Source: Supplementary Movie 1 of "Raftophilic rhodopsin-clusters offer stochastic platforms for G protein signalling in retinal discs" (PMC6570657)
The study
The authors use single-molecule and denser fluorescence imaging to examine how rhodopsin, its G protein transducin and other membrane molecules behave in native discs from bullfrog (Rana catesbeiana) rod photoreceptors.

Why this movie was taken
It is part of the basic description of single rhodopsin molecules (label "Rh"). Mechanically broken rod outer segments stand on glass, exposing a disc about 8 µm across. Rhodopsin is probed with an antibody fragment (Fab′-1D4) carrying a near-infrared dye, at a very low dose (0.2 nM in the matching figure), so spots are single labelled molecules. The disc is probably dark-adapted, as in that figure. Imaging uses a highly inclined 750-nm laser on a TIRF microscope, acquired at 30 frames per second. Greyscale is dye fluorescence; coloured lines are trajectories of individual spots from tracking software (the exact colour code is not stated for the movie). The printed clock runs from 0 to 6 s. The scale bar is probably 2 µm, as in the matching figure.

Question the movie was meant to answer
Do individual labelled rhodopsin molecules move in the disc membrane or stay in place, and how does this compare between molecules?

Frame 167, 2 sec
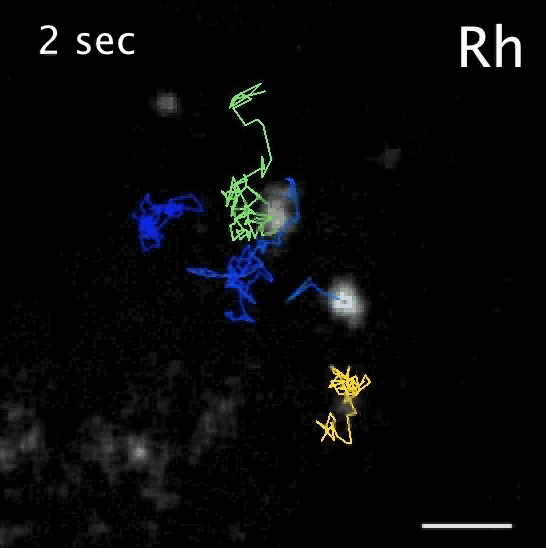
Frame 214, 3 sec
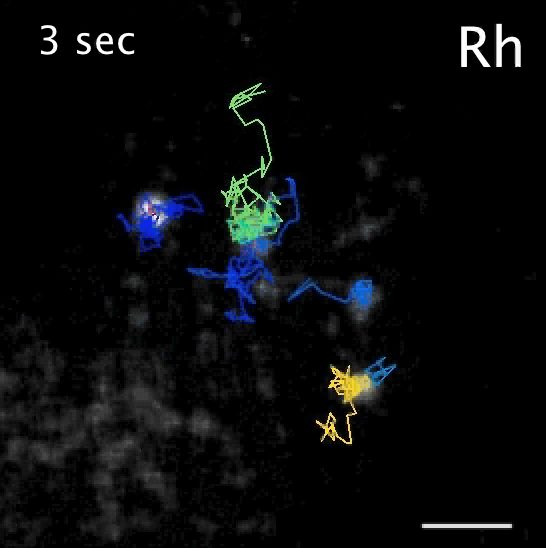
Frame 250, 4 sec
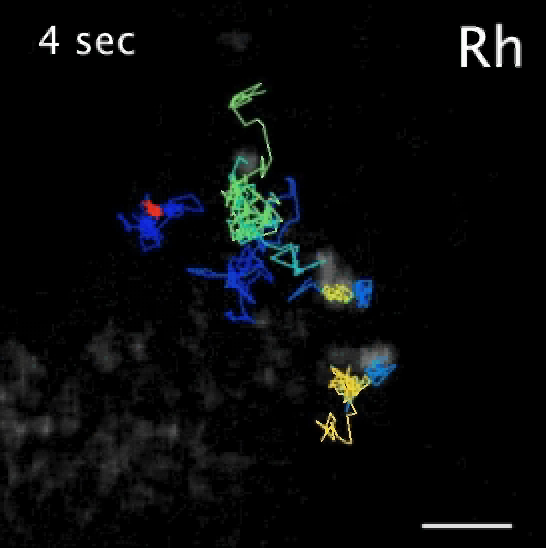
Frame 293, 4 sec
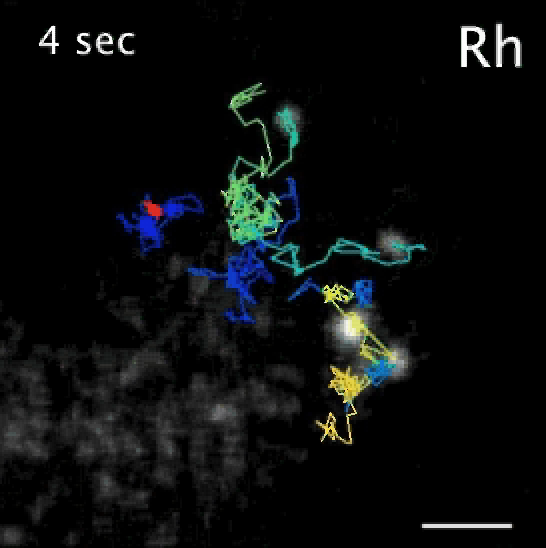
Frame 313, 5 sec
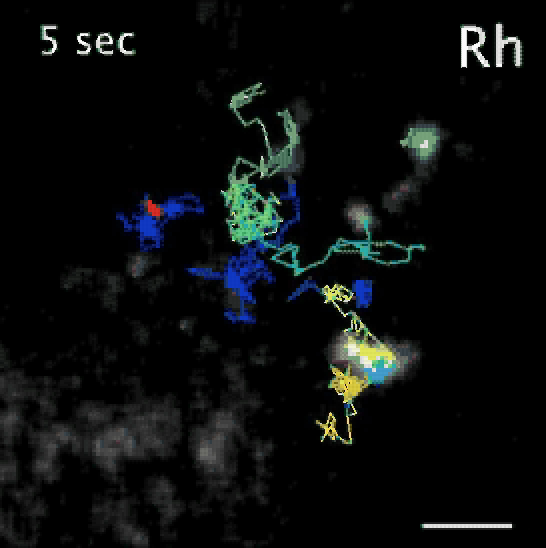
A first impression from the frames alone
A bright compact spot appears four times at nearly the same place, separated by dark or mobile periods. Seen: spots at frames 158, 259 (faint), 304 and 395 fall within about 0.3 µm of one another by eye. Between 304 and 395 the newcomer moves away and then returns to become bright and compact again. The notes linked only the first visit with the newcomer's arrival. Inference: this may be a fixed site where receptors slow down, such as a rhodopsin cluster, a disc rim or an incisure edge. It could also be a spot of better focus, a Fab′-binding site, or one blinking receptor that stays nearby.

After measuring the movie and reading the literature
Receptor's repeat visits to one spot: chance
Four spots at the upper-right edge of the disc do fall within about 0.3 µm of one another, but two are faint passing signals and the other two are one wandering receptor coming back, which ordinary random motion can explain, although this short movie cannot rule out a weak trap.

Rhodopsin diffuses in the disc membrane, so a place visited again and again could mark a trap, an edge feature or a stable cluster. The reader saw four visits to one place at the upper right. Does the place hold receptors, or does wandering bring them back?

The distance is right: 4 of 4 named spots lie within 0.28 µm. The rest is weaker. Frame 259 scores 18, no more than the strongest noise outside the disc (20). Frame 158 begins a 0.27-s flicker that is brightest 0.57 µm away. Frames 304 and 395 belong to one gapless track of 49 detections. So one molecule clearly returned once.

The test a trap most needs, slower steps at the site, cannot decide. Only four steps fall there (p 0.14), and such a test would find the paper's slow state 18% of the time. A trap is therefore unsupported, not refuted.

Is chance enough? The molecule moves at about 0.39 µm²/s, near the published median of 0.34. Simulated walkers leave by 0.8 µm and return within 0.3 µm in 30% of free runs and 35% near a rim. Being back at the very end, as here, is less common: 9% and 17%. On the real track, 12 of 39 start points show such a return. Compared only with other rim positions, 46 of 278 covered ones have as many separate visits at the lowest threshold and 94 of 151 at the highest; including uncovered rim the figures are 8% to 17%. The site is somewhat busy, not exceptional. A weak fall of brightness with distance is matched by a fall with time, and the brightest frame lies 0.61 µm away.

The nearest structural rival is the lobed frog disc. The paper states that incisures partly confine some molecules, and removed such tracks from its diffusion estimates. This track flattens after about 0.7 s, but free simulations do so as strongly in 44% of runs. Fig. 1e draws what appears to be this track against the rim. Edge or lobule may contribute; neither is shown.

In the passages and figures I read, the paper never describes repeat visits; it calls rhodopsin mobile and its clusters transient. Bulk measurements in amphibian rods agree on mobility and incisures, and a trapping study warns that Brownian motion alone gives apparent blocks.

Conclusion: the coincidence is seen in one movie; a special site is not supported. Diffusion near the edge is sufficient. Longer recordings with many molecules are needed to exclude a weak trap.

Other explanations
Incisure or lobule confinement, or the rim, favouring returns (about 25% as a contributor; not exclusive). For: the paper's Methods name partial confinement by incisures and exclude bent-MSD tracks, the Reporting Summary names small lobules, Fig. 1e draws this track against the rim, and this track's MSD flattens near 0.82 µm² after about 0.7 s. Against: free simulations have an MSD this low at that lag in 44% of runs and an extent this small in 20% (rim: 54% and 33%). Not shown.
Fixed trap or cluster site (about 6%). For: brightness falls with distance (rho -0.33, p 0.02), near steps are shorter (median 0.16 against 0.24 µm; one-sided p 0.14), and the end return is uncommon in free simulation (9%). Against: brightness also falls with time (rho -0.41), step size does not follow distance (rho -0.08, p 0.60), brightest frame is elsewhere, paper's clusters are mobile with tau 0.13 s.
Focus or illumination patch (about 3%). Against: peak 0.61 µm away. Stripes seen in the lower left cannot be assessed here.
One blinking molecule present from frame 158 (about 5%): not excluded; 1.4 s with only faint detections up to 1.2 µm away argues against.
Fab′ landing at frames 297-301 (arrival only, about 40%): score rises 25, 47, 110; diffusion or unblinking would look alike.

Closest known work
PMC6570657 (source, opened): same data; mobile rhodopsin, transient clusters, and partial confinement by incisures already stated; repeat visits not discussed.
PMC2736152 (nearest other paper, opened at passages): amphibian and gecko rods, D about 0.4 µm²/s after correction, petal-like incisures that hinder diffusion, variable immobile fraction. Same mobility and geometry; bulk absorbance, no single molecules.
PMC8394669 (opened at passages): recurrence-matrix trap detection; free Brownian motion alone gives some apparent blocks. Same caution, other receptors.
PMC4619631 and PMC10361718 (abstract openings only): static frog nanodomains; incisure formation.
Left as new: nothing supported, only the coincidence of positions in one 6.6-s movie.

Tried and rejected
Trap by step size: no effect, but power only 18-35%, so not counted as a refutation. Brightness patch: peak lies elsewhere. Confinement by MSD and extent: within free diffusion. Unusual recurrence: my first map (25-50%) mixed rim and interior; the rim-matched map gives 16.5-62% of covered and 8-17% of all rim positions. Thresholds and radius were chosen after seeing the site. Returns of other molecules were not measured because track lines cover them. Tracking is a simple nearest-bright-spot chain on compressed, contrast-clipped video (207 images kept where about 198 are expected, so a few may be repeats); Fig. 1e was registered by hand. A check ran out of memory and was redone in a check.

